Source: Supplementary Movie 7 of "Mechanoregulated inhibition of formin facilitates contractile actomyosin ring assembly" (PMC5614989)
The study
The authors ask how the formin Cdc12, which assembles actin filaments, and the myosin Myo2, which pulls on them, work together in fission yeast (Schizosaccharomyces pombe) cell division. They combine purified proteins on beads, simulations and live-cell imaging.

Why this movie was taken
It is part of the live-cell test, comparing control cells with cells carrying an altered formin. Upper row: three control cells (cdc12). Lower row: three mutant cells (mDia2), in which the actin-assembling FH1FH2 domains of Cdc12 are replaced by those of the mammalian formin mDia2. All cells express the myosin regulatory light chain Rlc1-3GFP, a marker of cytokinesis nodes (membrane-bound ring precursors) and the contractile ring; the signal appears dark on a light background. White lines outline the cells. Arrowheads added by the authors, in the lower row, point to Rlc1 structures: red open ones mark nodes, blue filled ones a second category. Spinning disk confocal, stacks of four slices every 15 s; the clock (min:s) runs from 00:00 to 29:45. Scale bar 5 µm.

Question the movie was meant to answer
How does the Rlc1 signal change in shape and position over time in control and mutant cells, and do they differ?

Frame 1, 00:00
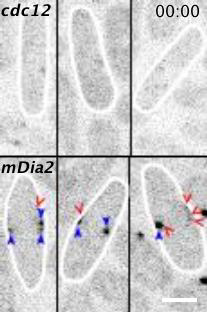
Fission yeast divides by building a contractile ring of actin and myosin around its middle. In other work, cortical nodes mark a broad medial band during interphase; at mitotic entry Mid1 is activated there and they gain Myo2 with its light chain Rlc1, and the formin Cdc12 (PMC7661037). Cdc12 nucleates filaments and stays on their growing barbed ends, Myo2 on neighbouring nodes captures and pulls them, and cofilin severing breaks the connections. Repeated search, capture, pull and release gathers the nodes into a ring, which then matures and constricts. Pulling on a filament also tugs on the formin holding its end, so swapping in the mDia2 FH1FH2 domains asks whether assembly depends on how this particular formin responds to that force.

At time zero the control cells have little organised myosin: Rlc1 is mostly diffuse in the cytoplasm, with only a few faint specks that could be early nodes or noise, so they are probably at or just before node recruitment. The mutant cells already concentrate Rlc1 in a few dense spots at the cortex near mid-cell, some far darker than a faint node, which suggests that many myosins are clustered there. The filled arrowheads mark such clumps. One frame cannot show whether these arose from nodes pulled together or were left from an earlier attempt at division, and the two rows may not be at the same cell-cycle stage.

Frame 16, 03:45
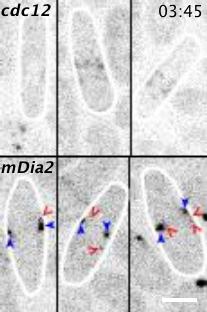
The control cells are now recruiting myosin to nodes. In the third cell, Rlc1 spots persist and multiply around the middle from about one minute, and in the second a loose band of faint spots forms in the last minute or so. The first still shows almost none. These scattered, similar spots fit Myo2 loading onto many separate nodes before they are drawn together.

The mutant cells instead gather myosin locally. In the third, a new dense clump appears by 01:15 on the cortex opposite the old one, among faint nodes, and persists, so at least some clumps form during the movie rather than being left from an earlier attempt. In the first, neighbouring spots along one side condense into one compact clump by 03:45. Myosin is probably pulling nearby nodes together, although direct recruitment could also enlarge a clump. Clumps on opposite sides stay apart, so local pulling has not yet linked them into a ring.

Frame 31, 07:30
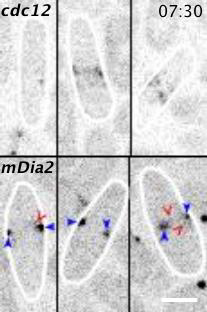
The control cells are turning separate nodes into a shared equatorial structure, each at its own stage. In the second, the loose band narrows to about 1.3 µm by 06:15, still beaded and darkest at a dense patch on one cortex, as expected if Myo2 pulls nodes together along filaments made by Cdc12. It then loosens into scattered nodes over roughly 3 µm by 06:45 and regathers into an uneven line by 07:30, so even control connections break and re-form. In the third, Rlc1 spots darken but stay spread in a broad band; the first holds one faint cortical spot, probably an early node.

The mutant cells still recruit nodes but keep their myosin in separate clumps. In the second, one clump grows denser from about 04:30, briefly elongated at 07:00 and compact again by 07:30, perhaps by absorbing a neighbour, while the opposite clump pales after the first minute or so of the interval. In the third, faint nodes are marked between the two clumps around 05:30–06:15, yet no continuous line forms; from 07:00 its largest clump moves inward from the cortex and pales. Local gathering therefore seems to work, while connections across the cell fail or do not last. Whether mDia2 filaments resist pulling differently cannot be read from Rlc1 alone.

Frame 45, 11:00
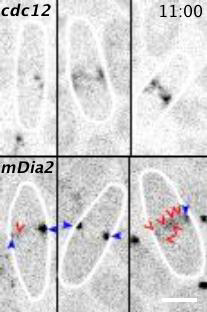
The control cells continue to gather nodes at their own pace. In the third, the broad band narrows by about 09:45 into a short, beaded structure across the cell, darkest near its two sides, as expected if Myo2 is drawing nodes into a ring. In the second, the line alternately widens, around 09:00 and 10:30, and narrows, around 09:30–10:15, and one end stays splayed at 11:00, so its connections are probably still breaking and re-forming, although a tilted ring could look similar. The first gains a second persistent spot and is still recruiting nodes.

In the third mutant cell, the clump that had left the cortex loosens by 08:45 into a patch of faint nodes, many of them newly marked, and only briefly is a clump marked there again, while its opposite partner stays at the cortex. Clumps can therefore be lost as well as formed, whether by dispersal or myosin turnover. In the first, one clump stays dense while the opposite one fades by 11:00; in the second, a loose clump compacts by 08:45 as its partner weakens, and the partner recovers only around 11:00. None of the three forms a continuous ring, which suggests local pulling without lasting long-range links.

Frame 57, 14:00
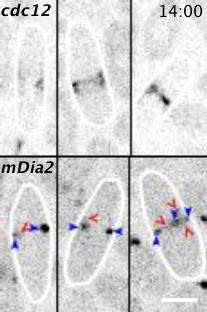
The control cells are now consolidating their rings. In the second, the wide, uneven line tightens into a narrow one across the cell by about 12:00 and stays there, still frayed at its ends, so node connections seem to be outlasting their breaks. In the third, two dense patches joined by a bridge become a straighter bar by 11:30–12:00, with some Rlc1 still splayed at one end. Neither ring visibly constricts, and their darker ends partly reflect seeing a ring side-on. In the first, the two discrete spots blur into a loose patch by about 12:00, and faint Rlc1 now also appears along the opposite cortex, so node recruitment is spreading around the cell.

In the third mutant cell, scattered nodes gather into several clumps: fewer separate nodes are marked by 13:30, and an uneven, interrupted row crosses the cell at 14:00. Long-range alignment is therefore not wholly absent, but continuity is. In the first, the faint clump gives way to separate nodes around 12:15–13:15, then a weak clump returns at 13:30, while the opposite one stays dense. In the second, one clump loosens as the other persists. Probably myosin keeps regathering nodes, but the links do not spread tension evenly.

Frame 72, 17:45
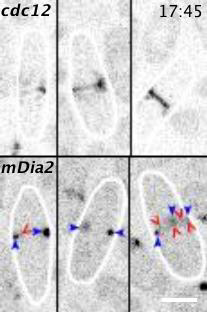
The control cells are making their myosin continuous around the equator. In the third, the two dense patches and their bridge even out into a straight bar by 16:30–17:45, as expected when nodes merge and tension is shared along a maturing ring, though a short strand of Rlc1 still splays from one end. In the second, the frayed side tightens, but myosin piles up at the opposite side, so the ring is closed in but uneven. The first compacts its loose patch into one dense cortical spot by about 15:00, while faint nodes persist on the opposite side and only a faint trace reaches across the cell at 17:45. No ring has clearly constricted.

The third mutant cell loses its interrupted row by 15:15, when many separate nodes and one clump are marked, regathers three clumps by 16:00, then loosens again by 17:45. Its alignment was therefore reversible, probably because filament links break or fail to hold under pulling. In the first, the weak clump grows unevenly through the interval, to roughly twice its earlier signal by about 16:00, and stays separate from the dense one. In the second, one clump becomes diffuse while the other briefly stretches and recompacts. Gathering persists in the mutants, but its gains do not accumulate into a ring.

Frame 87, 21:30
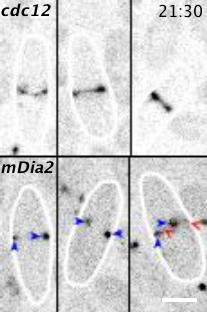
The first control cell now links its myosin across the equator. Its Rlc1 had been mostly one dense cortical spot facing a few faint nodes. From about 18:00 those nodes darken into distinct patches on the opposite side, the dense spot stretches inward, and a curved, beaded line joins the two sides by about 19:00–19:30 and persists. A clump is therefore not peculiar to the mutant; the controls can spread or join theirs into a ring, probably because connections hold long enough for Myo2 to pull distant nodes into line. In the second, the pile-up tightens and the line darkens by 21:00. The third draws in most of the strand splayed from one end by 21:30, as if stray nodes are being pulled into the ring, without clear constriction.

The third mutant cell regathers its loose central patch into a dense clump by 19:00, darkest around 20:15. Fewer separate nodes are marked by 21:30, probably through absorption, yet the neighbouring clumps have not fused and only a faint trace extends toward the far side. In the first, the weaker clump thins by 20:00 and partly returns, and the stronger one starts to lose signal after 19:30; in the second, the weaker clump compacts, loosens and partly recovers. Contraction still ends in clumps.

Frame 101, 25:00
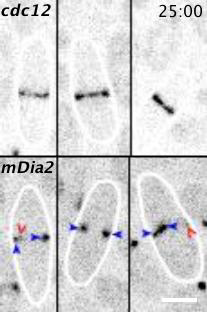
The control cells are now evening out the myosin in their rings, and probably the tension too. In the first, the curved, beaded line straightens between about 22:00 and 23:45 and stays across the cell, as expected if the linked nodes are pulled taut, though it remains grainy. In the second, the paler side gains Rlc1, so the earlier pile-up becomes less one-sided. The third evens out too; none clearly constricts.

In the third mutant cell, the central clump loosens into several clumps and nodes by 22:45–23:15, then these condense, joining the cortical clump as a short, dense oblique bar by 25:00. Neighbouring clumps can therefore fuse, probably by myosin pulling over short distances, but the bar spans only part of the cell and a lone node remains marked on the far side. In the second, the weaker clump nearly fades by 23:15, then recondenses by 24:30 without joining its opposite partner. In the first, the long-dense clump drops to about half its 19:30 signal by 23:15 and then partly recovers, while its weaker partner hardly changes. Even the most stable clump can therefore shed myosin, by dispersal, turnover or a shift out of focus.

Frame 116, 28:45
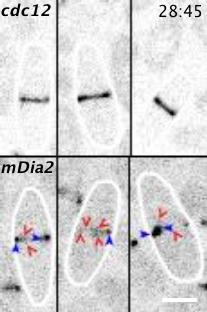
The control cells are finishing the smoothing of their rings. The third becomes the most even of the three, the second keeps only small differences along its length, and the first forms a straight bar that is still slightly grainy. Nodes have probably merged into a shared actomyosin bundle. All three rings stay about 4–5 µm wide, so they are maturing without clear constriction.

The mutant cells show both ways an assembly attempt can fail. In the third, the oblique bar shortens into one dense, rounded clump by about 28:00, still on one side. Myosin is therefore contracting what it has linked, but with no hold on the far side this probably just packs the nodes together. In the second, one long-lived clump dissolves into nodes by 25:45. The other has left the cortex, shifting about 1.5 µm inward by 26:15, and loosens in turn as the freed nodes trail toward it. That order suggests that the two sides were briefly linked and pulled on each other before the links gave way, although independent loss or cell movement could look similar. A faint row between two weak clumps at 28:00 is loose nodes and one weak clump by 28:45. The first strengthens its weaker clump, with separate nodes still between the two sides.

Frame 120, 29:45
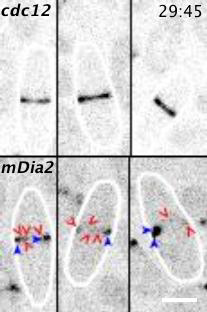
The control cells now hold steady: all three keep a straight Rlc1 bar across the middle with no constriction, so their rings are assembled and maturing. In other work, fission yeast rings hold this size for about 10 min before constricting (PMC7661037).

The mutant cells end without a ring. In the third, the dense clump stays rounded on one side with only faint, changing spots beyond it. In the second, the remaining clump recompacts at the cortex by 29:45, but the nodes toward the opposite side stay pale and loose, and a clump marked there at 29:00 is gone 15 s later. In the first, a short trail of nodes extends from the weaker clump toward the stronger one without bridging the gap.

Over the movie, controls turned nodes or clumps into lasting rings, while these mutants kept recruiting and gathering myosin but lost each gain in alignment. This fits Cdc12's own FH1FH2 domains being needed for even gathering, perhaps through their response to Myo2's pull. The fault could lie in links that break too soon, since tension makes mDia2 release filaments faster in vitro (PMC5969902), or in links that are not released or crosslinked properly, since cofilin and α-actinin mutants also clump nodes (PMC11433389). Rlc1 shows neither force nor actin, and mDia2 could also differ in nucleation or elongation.

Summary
Fission yeast builds its division ring from cortical nodes. In the search-capture-pull-release model known from other work, Cdc12 makes filaments that Myo2 on neighbouring nodes captures and pulls. Control cells began with mostly diffuse Rlc1 (00:00), then recruited it to scattered nodes from about one minute, each at its own pace. The second drew them into a beaded line by 06:15, lost it at 06:45 and regained it by 07:30. The third formed a straight bar by 17:45 and drew in a stray strand by about 21:30. The first passed through a dense cortical spot facing faint nodes, linked across the cell by about 19:30, and straightened by 25:00. All three held unconstricted rings about 4–5 µm wide at 29:45.

Mutant cells already had clumps at 00:00. They kept recruiting and gathering nodes, but gains in alignment reversed: the third cell's interrupted row at 14:00 was lost by 15:15, and its oblique bar at 25:00 rounded into a one-sided clump by 28:00. Contraction therefore still seems to work locally, while lasting alignment around the equator fails. Links may break too soon under tension, or may not be released or crosslinked properly; clumping also follows loss of cofilin function or α-actinin (PMC11433389).

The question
Control Rlc1 went from diffuse signal through nodes, and in one cell a dense clump, to a straight, continuous bar across the middle (07:30, 17:45, 25:00, 29:45). Mutant Rlc1 alternated between separate nodes and dense clumps, which moved, fused or dispersed without forming a continuous ring (07:30, 17:45, 25:00, 29:45). The rows therefore differ. For these six cells the movie answers this clearly, but only partly for the genotypes: three cells each were chosen and their cell-cycle stages are not matched. In the same paper's wider-field movie (Supplementary Movie 6), several mutant cells do turn clumps and nodes into continuous bars within 25 min, while others keep clumps, so the defect there is uneven or delayed assembly rather than a complete block. This movie does not show why the rows differ, because actin, formin and force are not imaged.

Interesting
First, a control cell passed through a dense one-sided clump (15:00–17:45) before forming a ring. Clumping may be a normal, correctable state, with rescue rather than avoidance separating the genotypes; in other work, clumps in cells lacking α-actinin mostly resolve before constriction (PMC11433389). I am fairly sure of the sequence, less of its meaning. Scoring clump lifetime and fate in many staged cells would test it.

Second, the two clumps in the second mutant cell were lost in sequence: one dissolved by 25:45, and the other shifted about 1.5 µm inward and loosened by 26:15. They could have been mechanically linked and pulled on each other, or share a cell-wide change in actin turnover; focal drift, cell movement or chance is also possible. Confidence is low. Imaging actin alongside Rlc1, cutting between clumps with a laser, or slowing cofilin severing would help.

Third, the mutant cells look broader and more tapered than the controls from 00:00. Earlier division defects or altered growth could cause this, and a wider equator might itself hinder linking. Confidence is moderate for shape in these cells, low for cause. Measuring populations and comparing width-matched controls would test it.

